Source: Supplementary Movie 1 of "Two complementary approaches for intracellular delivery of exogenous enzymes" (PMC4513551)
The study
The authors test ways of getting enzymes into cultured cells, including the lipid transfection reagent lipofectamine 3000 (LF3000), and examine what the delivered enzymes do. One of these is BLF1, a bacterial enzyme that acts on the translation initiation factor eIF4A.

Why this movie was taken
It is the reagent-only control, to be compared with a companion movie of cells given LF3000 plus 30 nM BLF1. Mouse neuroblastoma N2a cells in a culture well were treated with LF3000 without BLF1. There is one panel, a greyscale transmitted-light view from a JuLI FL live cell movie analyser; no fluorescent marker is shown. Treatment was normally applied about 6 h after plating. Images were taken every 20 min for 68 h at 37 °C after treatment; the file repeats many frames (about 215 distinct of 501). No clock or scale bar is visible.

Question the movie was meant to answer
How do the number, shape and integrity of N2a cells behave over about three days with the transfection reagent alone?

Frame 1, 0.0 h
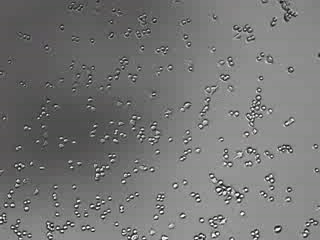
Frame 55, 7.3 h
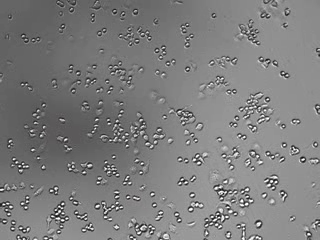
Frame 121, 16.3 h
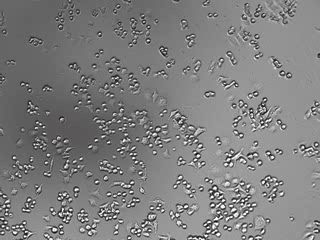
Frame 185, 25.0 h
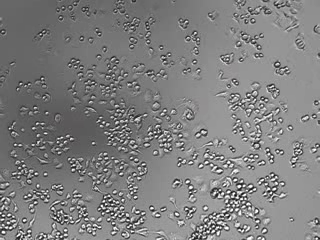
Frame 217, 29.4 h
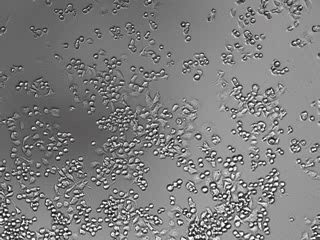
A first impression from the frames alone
Unusually large cells recur at one site for most of the movie, possibly a giant-cell lineage. A cell clearly larger than its neighbours sits at nearly the same place in the sampled frames. It is a big round cell at 0-9.7 h, a large ring-like cell at 11.6-13.6 h, a dark-rimmed cell at 25-31 h, and a granular sheet at 32.6 h that becomes a sphere at 34-37.8 h. Large spheres follow at 40-45 h, 46-58 h and about 60 h, with a less distinct one around 62-64.5 h. Earlier notes treated these as separate events. If they are related by descent, large size is being inherited locally: some daughters of slow or multipolar divisions would stay large, as in a polyploid clone. Continuous identity is not established because crowding hides several handovers. Repeated fusion, a sticky patch or chance are alternatives.

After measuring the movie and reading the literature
Oversized tumour cells keep reappearing in one patch
In a control culture of mouse neuroblastoma cells, several unusually large cells appear side by side in one small patch over about 60 hours, but only one of about six break-ups there could be followed to a piece that stayed larger than its neighbours, so the idea of a giant-cell family remains untested.

The decisive tests for a giant-cell lineage, ancestry labels and a DNA marker, cannot be run on this unmarked movie. The one that could, whether this site has more large cells than equally crowded places, came out mostly against: after joining broken tracks only 1 of 5 settings gave p below 0.05 for the site (0.043; others 0.115 to 0.58). An earlier version with fragmented tracks gave 0.001 to 0.15 and probably counted some cells more than once.

The large cells themselves are real. The field is stable and 214 distinct images lie about 20 min apart. Rim radii are 3.25-4.75 px against a median of 2.25-2.5 px for ordinary cells, although the early cell A and daughter E reach only about the 95th percentile at some times.

Viewing every distinct image changes the description: there is no single recurring cell. A is followed from the start, is a sphere for about 4 h and breaks up at 15-16 h. A knot of touching cells follows in which identities are lost. B spreads as a granular sheet, is a sphere from 34 to 38 h and splits into about three or four bodies. C rounds beside B while B is still flat. Later a flat cell D lies beside E, and a sphere at D's place lasts from 52 to 58 h. Two further large cells coexist, one breaking up at 61 h.

Of about six such break-ups at the site, one could be followed to an enlarged product: B to E. In 11 images from f281 to f301, E stays at the 90th-100th size percentile of its neighbours with steps of 3 px or less, with the caution that bodies touch at f288-294. After f306 the automatic following fails, and later identity of E is by eye. A to B, C to D and the origin of F are unresolved. Merged outlines in the knot come apart again at f189, so fusion is not shown. Of three large cells examined elsewhere, none left large descendants nearby. The BLF1 movie has only isolated large cells but barely divides.

Mitosis, multipolarity, ploidy and heredity are all inferred. Neuro-2a is hyper-tetraploid with 70-97 chromosomes, so some oversized cells are expected. The source paper does not mention them. Recurrent multipolar division with surviving progeny is documented with proper markers in HCT116 and in heat-stressed lines. What is left is one unmarked, crowded N2a example of a known kind.

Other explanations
1. Unrelated large cells that merely persist near each other, or chance (35%). For: C and D separate from B and E; large cells elsewhere; joined-track test mostly not significant. Against: B to E.
2. Re-fusion of sisters or failed cytokinesis making new large cells (about 20% as main route; can coexist with the preferred reading). For: outlines merge in f121-186; B's pieces touch at f288-294. Against: single body at f186 is two again at f189, so overlap explains at least that one.
3. Cell-in-cell or stacking (10%). For: mottled interiors, a small round cell on flat cell D f336-364. Against: sheets and spheres have single outlines.
4. Sticky patch collecting large cells (10%). Against: none seen moving in. Not excluded.
5. Image artefact (<3%): stable field, many independent images.
6. LF3000 effect: not testable, no untreated movie; A is already present at frame 1.
(Rivals overlap; figures do not sum to 100%.)

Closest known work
Nearest opened: PMC13267767 (passages): 158 HCT116 lineages after induced genome doubling, 6 days, H2B marker; multipolar divisions recur over generations and about 20-30% yield viable daughters. Same: abnormal division with surviving products. Differs: induced, marked, true lineage trees. Left as new: only an unmarked N2a example with one followed large daughter.
PMC6721694 (opened): heat-stressed MGC-803/MCF-7; polyploid cells by slippage, cytokinesis failure or fusion, then multipolar division; spontaneous 0.6-1.4%. 
PMC2289843 (opened): prolonged multipolar metaphase in HEK293/WiT49; none in CHP212 neuroblastoma, which is against assuming it here.
PMC11593031 (opened): Neuro-2a hyper-tetraploid, 70-97 chromosomes; no time-lapse.
PMC10614354 (opened): polyploid subpopulations in an NIH/3T3-derived culture; calls for time-lapse.
Abstracts only: PMC9957731, PMC5923373.
No N2a time-lapse report found.

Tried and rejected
One continuous giant cell: rejected, B and C, and E and D, are visible together. Drift or repeated frames: rejected. Fusion at f176/f186: not accepted, two bodies again at f189. Special enrichment of the site: first looked significant, not kept as a claim after joining track fragments. Automatic following of E beyond f306: failed. The detector misses A and the flat sheets and is weak in late crowding, so counts are lower bounds and a null there is not strong. Lipofection-polyploidy literature: nothing relevant.

